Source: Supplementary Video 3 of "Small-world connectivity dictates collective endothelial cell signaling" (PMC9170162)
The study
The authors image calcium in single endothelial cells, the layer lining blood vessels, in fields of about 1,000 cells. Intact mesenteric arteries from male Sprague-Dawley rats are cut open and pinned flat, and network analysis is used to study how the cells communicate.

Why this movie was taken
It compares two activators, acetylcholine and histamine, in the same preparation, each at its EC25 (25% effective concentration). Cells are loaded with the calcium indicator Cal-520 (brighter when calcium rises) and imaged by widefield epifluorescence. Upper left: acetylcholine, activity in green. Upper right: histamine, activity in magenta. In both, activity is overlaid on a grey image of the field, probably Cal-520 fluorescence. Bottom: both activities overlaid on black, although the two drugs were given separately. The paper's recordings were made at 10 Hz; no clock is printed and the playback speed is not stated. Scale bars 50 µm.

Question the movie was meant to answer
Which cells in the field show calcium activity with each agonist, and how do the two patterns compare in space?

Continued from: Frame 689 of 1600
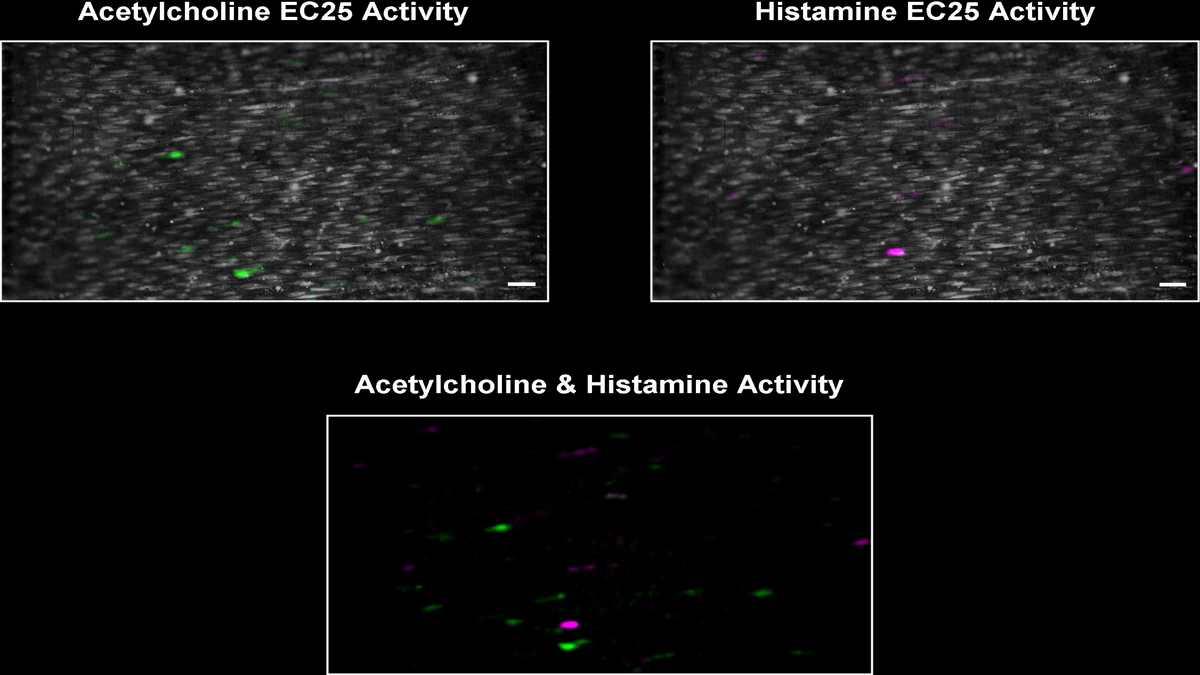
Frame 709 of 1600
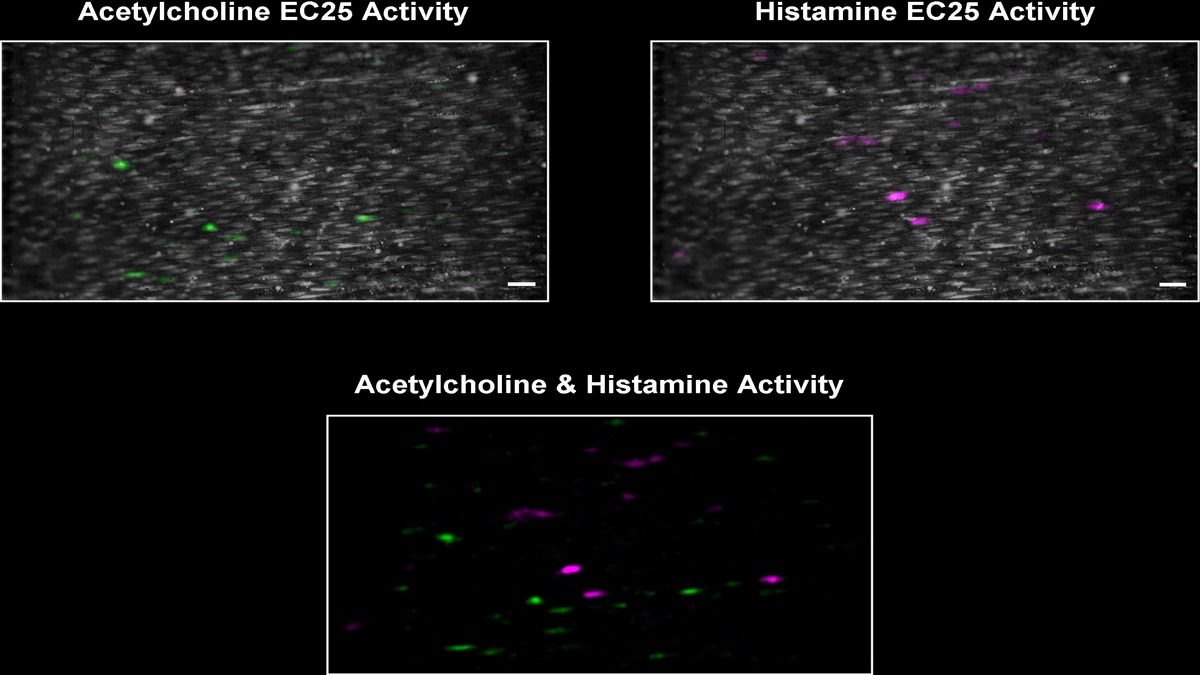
Histamine recruits another set of cells as the long-lasting lower cell fades. In mid-field, a faint streak becomes the brightest signal, then a second cell a few cell widths away rises after it; a distant right-hand cell also strengthens.

Above them, two weaker histamine signals each start as a small spot and lengthen in the same direction along the cell axis. In both, the starting end dims as the far end brightens, so the active part has already moved about 25 to 40 µm: calcium release is travelling. The longer signal reaches roughly 80 µm and ends as adjoining patches, so the wave probably crosses one cell and perhaps enters an end-to-end neighbour. Staggered independent firing remains possible, and neither signal spreads sideways.

Acetylcholine activity shifts to left-hand and mid-field cells as its lower-edge responder dies away. In the upper mid-field, the shared site loses its acetylcholine component, while histamine activity persists briefly as a smaller spot. Dual sensitivity remains plausible there, but the bright responders are still spatially separate.

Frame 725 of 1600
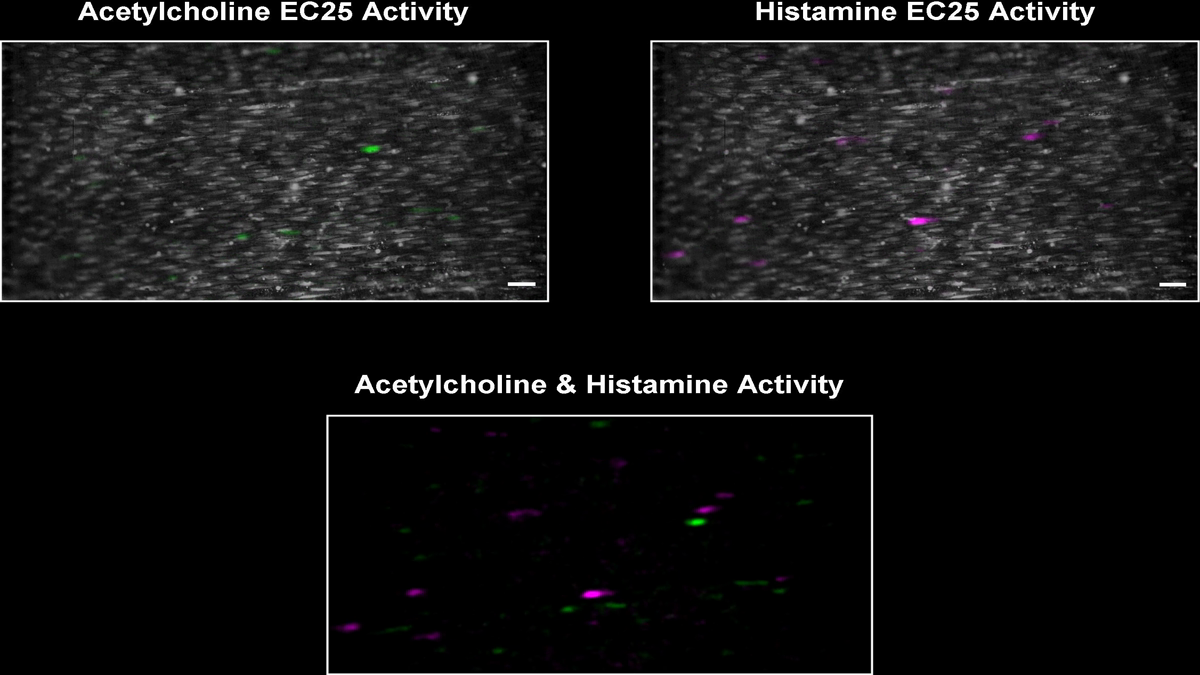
Acetylcholine activity drops to a few cells as its left-hand and mid-field pulses fade, but one upper right cell climbs from near silence to become its brightest responder. This cell lies within about 30 µm of a histamine responder that rose earlier in its own recording, yet their signals stay distinct. Such close pairing again suggests that drug sensitivity differs between near neighbours, probably through receptor abundance or IP3 signalling strength, rather than between large regions of the sheet.

Histamine's two mid-field cells complete a staggered sequence: the first shrinks to a spot and disappears, while the second lengthens, peaks and stays bright. Beside the upper right histamine cell, a weaker signal follows along a diagonal, which fits local coupling or a later independent response. Distant left-hand cells also rise, so a local relay cannot explain all recruitment. The two elongated histamine signals creep further along the vessel axis as they dim, each ending some 55 to 70 µm from where it began. That is more than most cells here span, so an end-to-end neighbour may have joined, but neither launches a wider wave.

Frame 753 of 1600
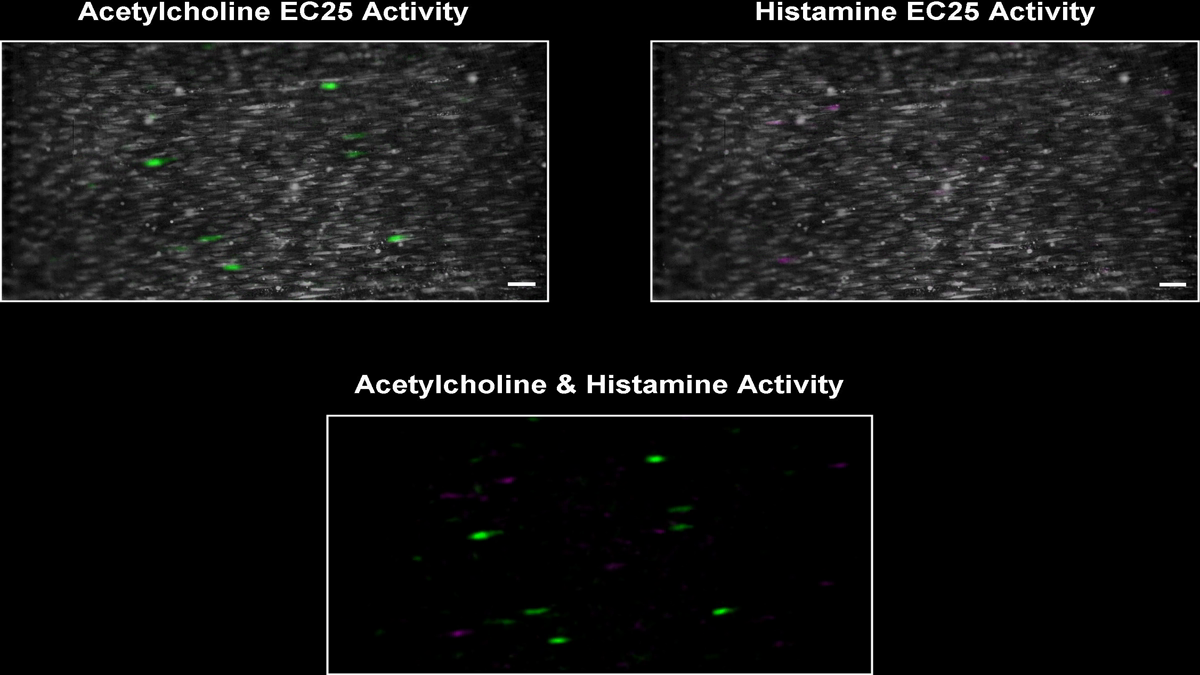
The two responses diverge in time: histamine's current responders fall almost silent, while acetylcholine, after its own dip, recruits about five scattered cells. Under histamine, the bright mid-field cell fades quickly, then upper left and lower left cells rise, peak and dim far apart. This second lull probably reflects sensitive cells refilling stores or recovering from IP3-receptor inactivation, though chance could also produce it.

In acetylcholine's upper right pair, the bright cell dims as the cell beside it rises, lengthens and then fades. The order fits a signal passed between neighbours, but no onward spread follows. The second cell lies almost exactly where the histamine responder had been, and their signals briefly overlap. My earlier use of this pair as evidence for separate sensitivities therefore weakens: one cell, or overlapping neighbours, probably responds to both drugs.

Elsewhere, a left mid-field acetylcholine cell starts as a streak and concentrates at one end, while distant upper and lower cells rise independently, mostly away from histamine's sites.

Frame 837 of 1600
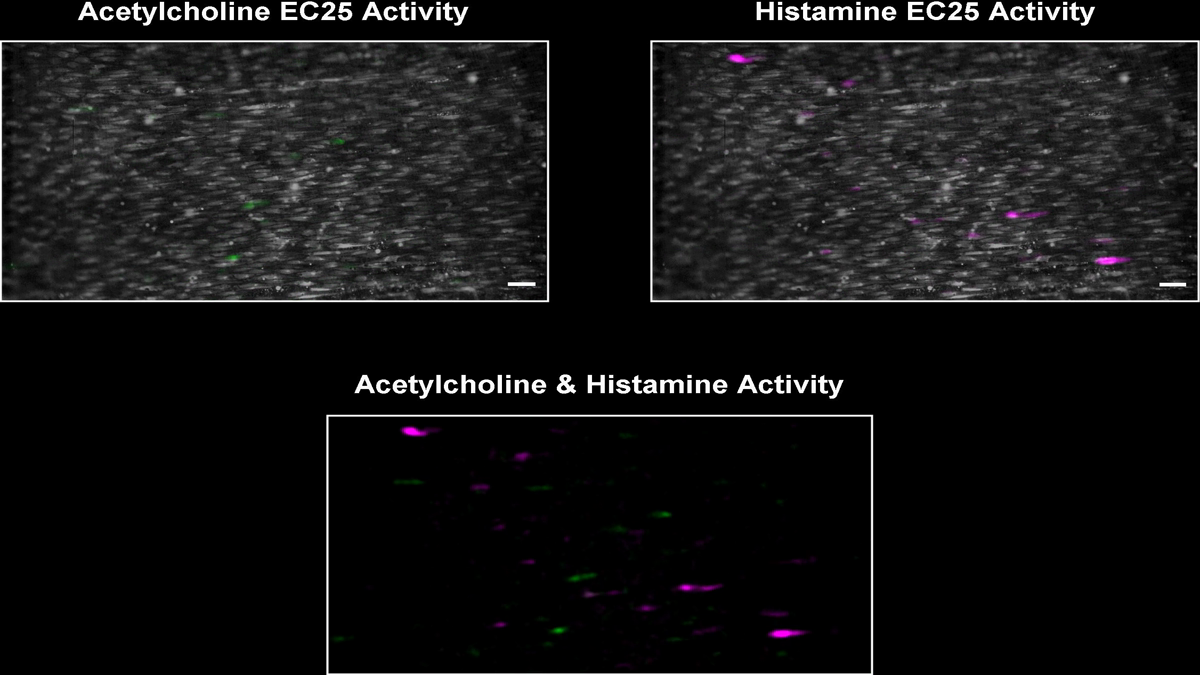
Histamine's lull ends with successive recruitment of new cells, while the acetylcholine response falls to a few weak ones. Under histamine, a faint lower left cell brightens first. As it fades, a lower-edge cell and two upper left cells rise, followed by an upper mid-field streak and finally bright cells at far-apart sites. Such scatter again favours staggered local release over a wave, with each responder probably recovering while others fire.

Acetylcholine's earlier cells fade as first a mid-field cell, then cells toward the lower right, pulse briefly.

Two sites strengthen the case for dual sensitivity. In the upper right, a weaker histamine pulse follows in almost the place where acetylcholine had just driven a bright one. At the lower right, acetylcholine drives a bright pulse, a histamine signal overlaps it as it fades, and histamine then makes it one of the brightest sites in its recording. My earlier view that the strong responders are spatially separate therefore needs qualifying: probably one cell responds strongly to both drugs, though tightly adjoining cells remain possible. Most other bright sites still differ.

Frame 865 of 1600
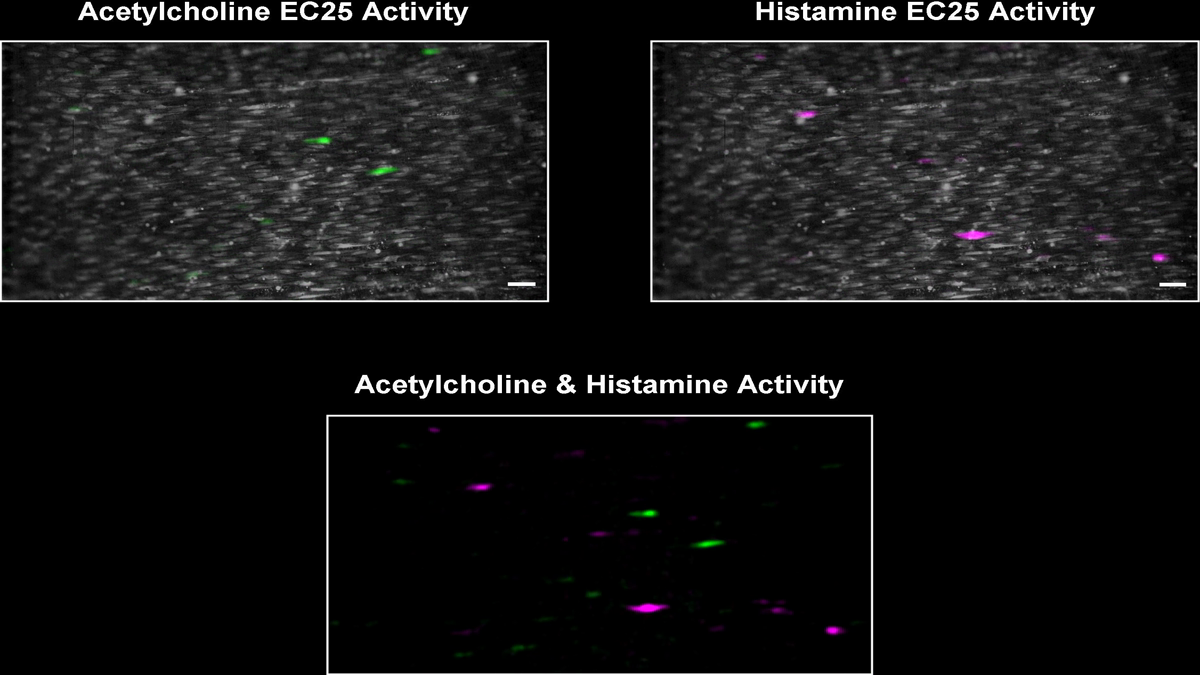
Acetylcholine activity recovers. A lower mid-field cell peaks, condenses at one end and fades, while above it a signal brightens as it shifts about 35 µm along the vessel axis. This distance fits calcium travelling within one cell or passing to an overlapping end-to-end neighbour. Another mid-field cell and one near the upper edge rise later.

Histamine's three strongest responders fade while others take over. The upper left one shrinks to a spot as a weak signal appears beside it, and a lower mid-field cell swells steadily into the brightest. A distant corner cell rises late, again without a connecting wave.

The brightest histamine cell gives the strongest case for dual sensitivity: it lies within a few micrometres of the acetylcholine cell that fired most strongly beside the fading cluster around frame 590. The two drugs used this site almost 300 frames apart, so comparing them at one instant would miss it. At a second mid-field site, a weak histamine pulse precedes a strong acetylcholine pulse in almost the same outline; at a third, weak signals partly overlap. Unequal strength at a shared site would fit cells that differ in receptor balance, though overlapping neighbours remain possible.

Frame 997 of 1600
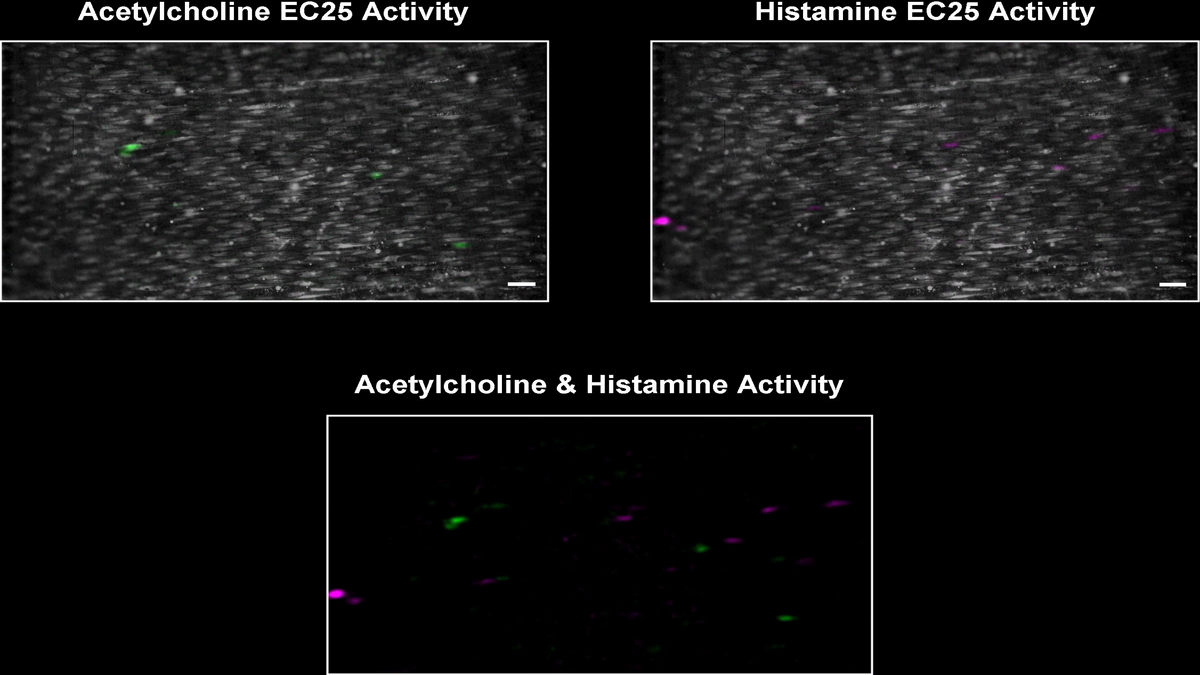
New calcium release falls to its lowest level since both responses became established, then restarts at a few sites. The acetylcholine pair and histamine's strong lower mid-field cell fade first. A bright upper-edge histamine cell and two upper acetylcholine cells follow and also fade, leaving both recordings nearly silent. The lull probably reflects many sensitive cells recovering IP3-receptor responsiveness or refilling stores, but random gaps among sparse pulses could look the same. Acetylcholine can thus fall almost as quiet as histamine, contrary to my earlier contrast; because the drugs were given separately, their shared timing implies no interaction.

During recovery, histamine weakly activates sites within tens of micrometres of its faded upper left responder, then briefly a lower mid-field cell, and finally a bright left-edge cell with a faint neighbour. An acetylcholine site on the left brightens from a faint spot into two touching patches, either two coupled cells or one unevenly active cell. No wave spreads. The strongest signals are far apart at any instant, but the upper left corner acetylcholine cell of this interval sits where histamine had driven a bright pulse around frame 595, so some sites are shared across time.

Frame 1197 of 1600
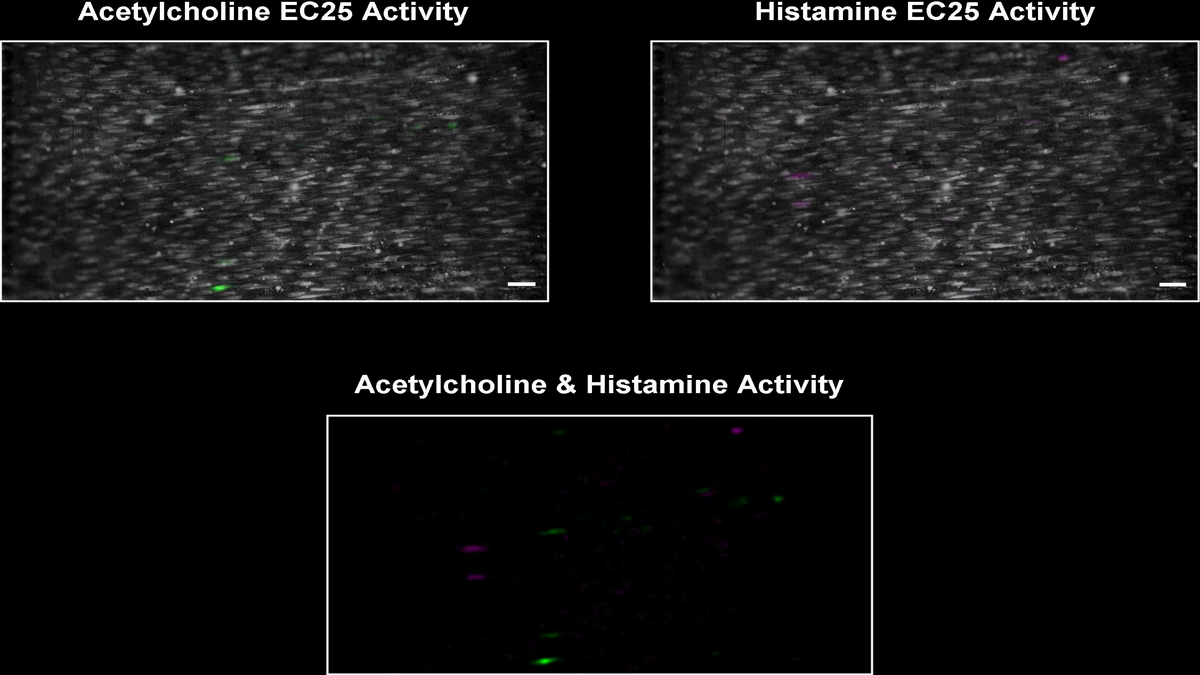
The two responses keep cycling, but their lulls no longer match. Acetylcholine falls nearly silent while histamine continues; as acetylcholine restarts, histamine climbs to about a dozen scattered sites and then falls to almost nothing. This fits each recording having its own sequence of release and recovery, or chance gaps among sparse pulses.

Under histamine, a very bright lower cell replaces the left-edge one and fades, followed by an upper-edge cell, a second bright lower cell, a left mid-field cell, an upper right cell and a weaker row of three along the vessel axis. The row could be locally coupled, but its order of firing is unresolved. After the lull, two close left-hand cells and one at the upper edge respond.

Acetylcholine restarts in two left-to-mid-field cells, then one intense upper right cell, then a lower-edge cell. Activity in the upper right cell creeps nearly 50 µm along the axis before dying out, so its last weak spot is probably the far end of a travelling rise, in the same cell or a neighbour.

Both bright lower histamine cells lie almost exactly where acetylcholine fired earlier in the movie, one of them repeatedly. Even histamine's strongest responders are therefore partly shared with acetylcholine, although responders active at the same instant seldom overlap.

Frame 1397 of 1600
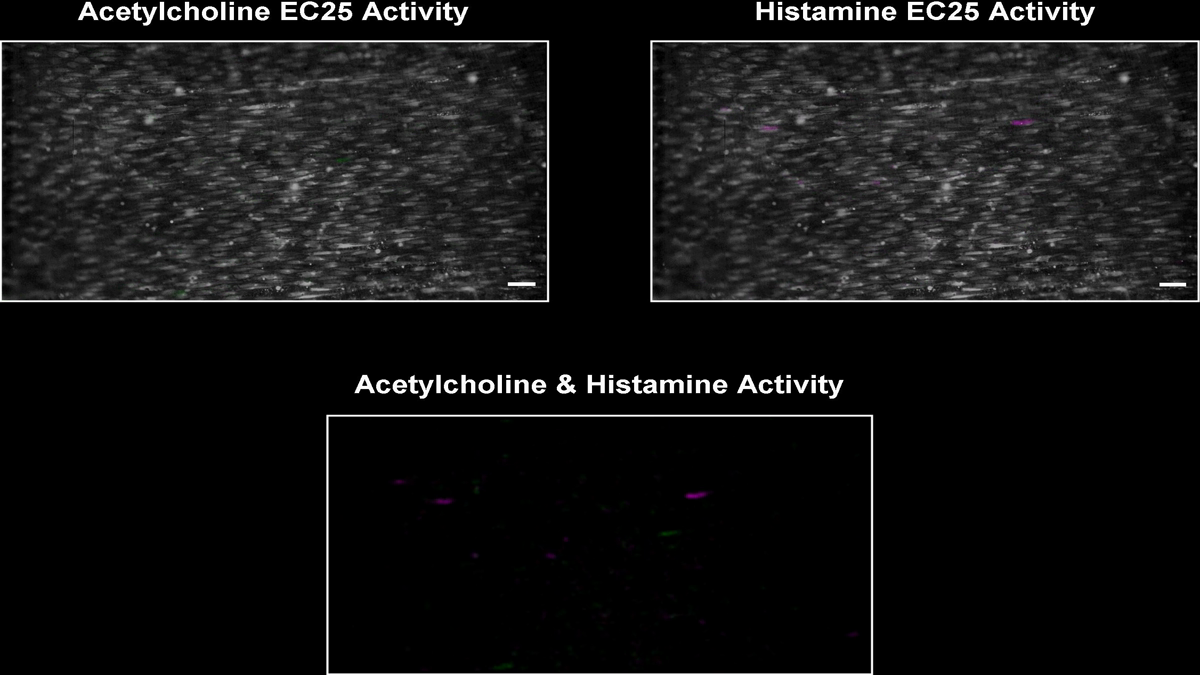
Some responders keep firing repeatedly, which shows that individual cells can cycle rather than fire once. Under acetylcholine, a mid-field cell gives the strongest pulse, falls silent while weak activity appears elsewhere, and then lights again more weakly at the same spot. A lower mid-field acetylcholine cell fires again where it had already pulsed four times, at intervals of 100 to 400 frames. That fits store refilling and IP3-receptor recovery under continuing stimulation, although an overlapping neighbour could look similar. Under histamine, an upper left site likewise lights, vanishes and returns.

Most recruitment still comes from turnover. Two bright histamine cells fire on the right in succession and fade to a weak phase; several scattered cells then rise, strongest toward the lower right, before giving way to weaker ones. Acetylcholine ends with only a few faint cells. No wave links any of these pulses.

The second bright right-hand histamine cell lies where the brightest acetylcholine cell of the upper right pair fired around frame 730, so that pair's distinct signals did not mean exclusive sensitivity. Elsewhere, as the mid-field acetylcholine cell repeats, a histamine responder lies within about 50 µm without overlapping it, so near neighbours can still differ.

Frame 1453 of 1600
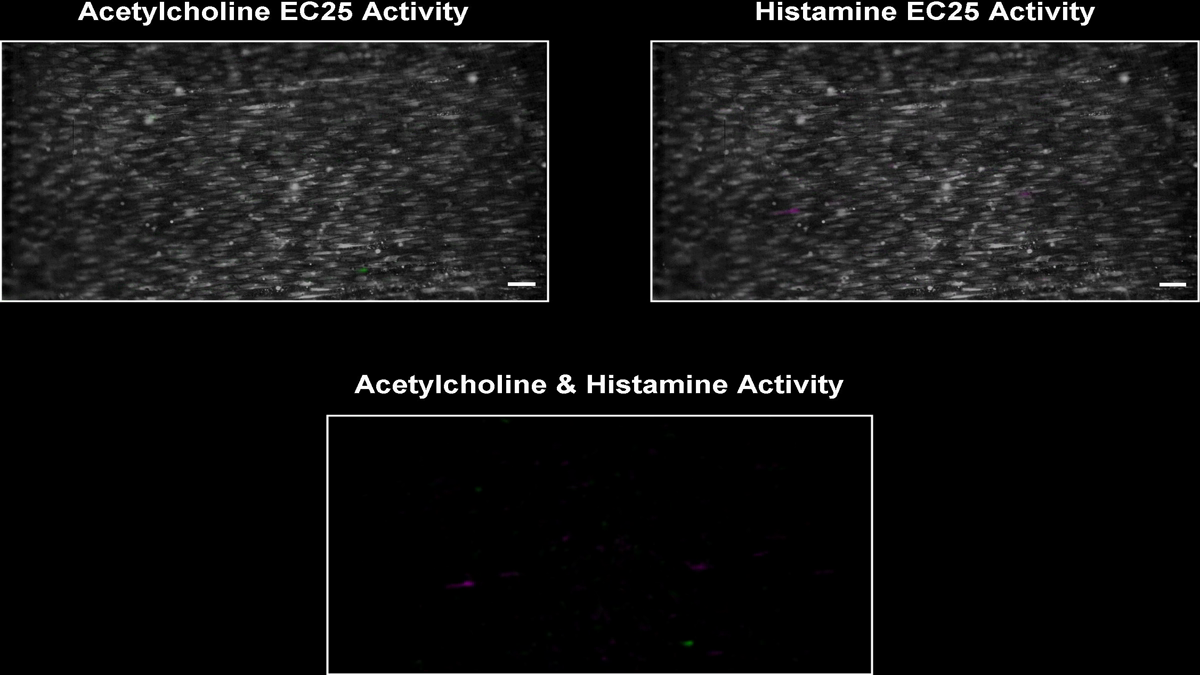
A faint acetylcholine responder at the lower edge develops into a strong, comparatively long calcium rise, lasting about 33 frames at half height against a typical 21. It climbs while two mid-field cells rise and fade, stays active after they have weakened, and then goes quiet. Release in this cell probably outpaces removal for longer than usual, until the store runs down or IP3 receptors inactivate; the overlay does not show how fast calcium is then cleared. Even this large rise recruits no visible neighbour, which weighs against calcium itself spreading readily from cell to cell, although cells beyond the field edge are unseen. The same spot gave one of histamine's strongest pulses around frame 800, so this lower-edge cell is probably sensitive to both drugs.

Under histamine, the right-hand cell fades as an upper left cell and a small round spot about 130 µm away peak together and decline together. The cells between stay quiet, so similar timing of independent events is likelier than a relay, and the round spot lacks a cell's outline and may not be a responding cell.

Both recordings then become almost silent before a left-hand histamine streak, a few weaker histamine cells and one lower-right acetylcholine cell rise. These new responders occupy separate sites, again consistent with cell-to-cell differences in drug sensitivity.

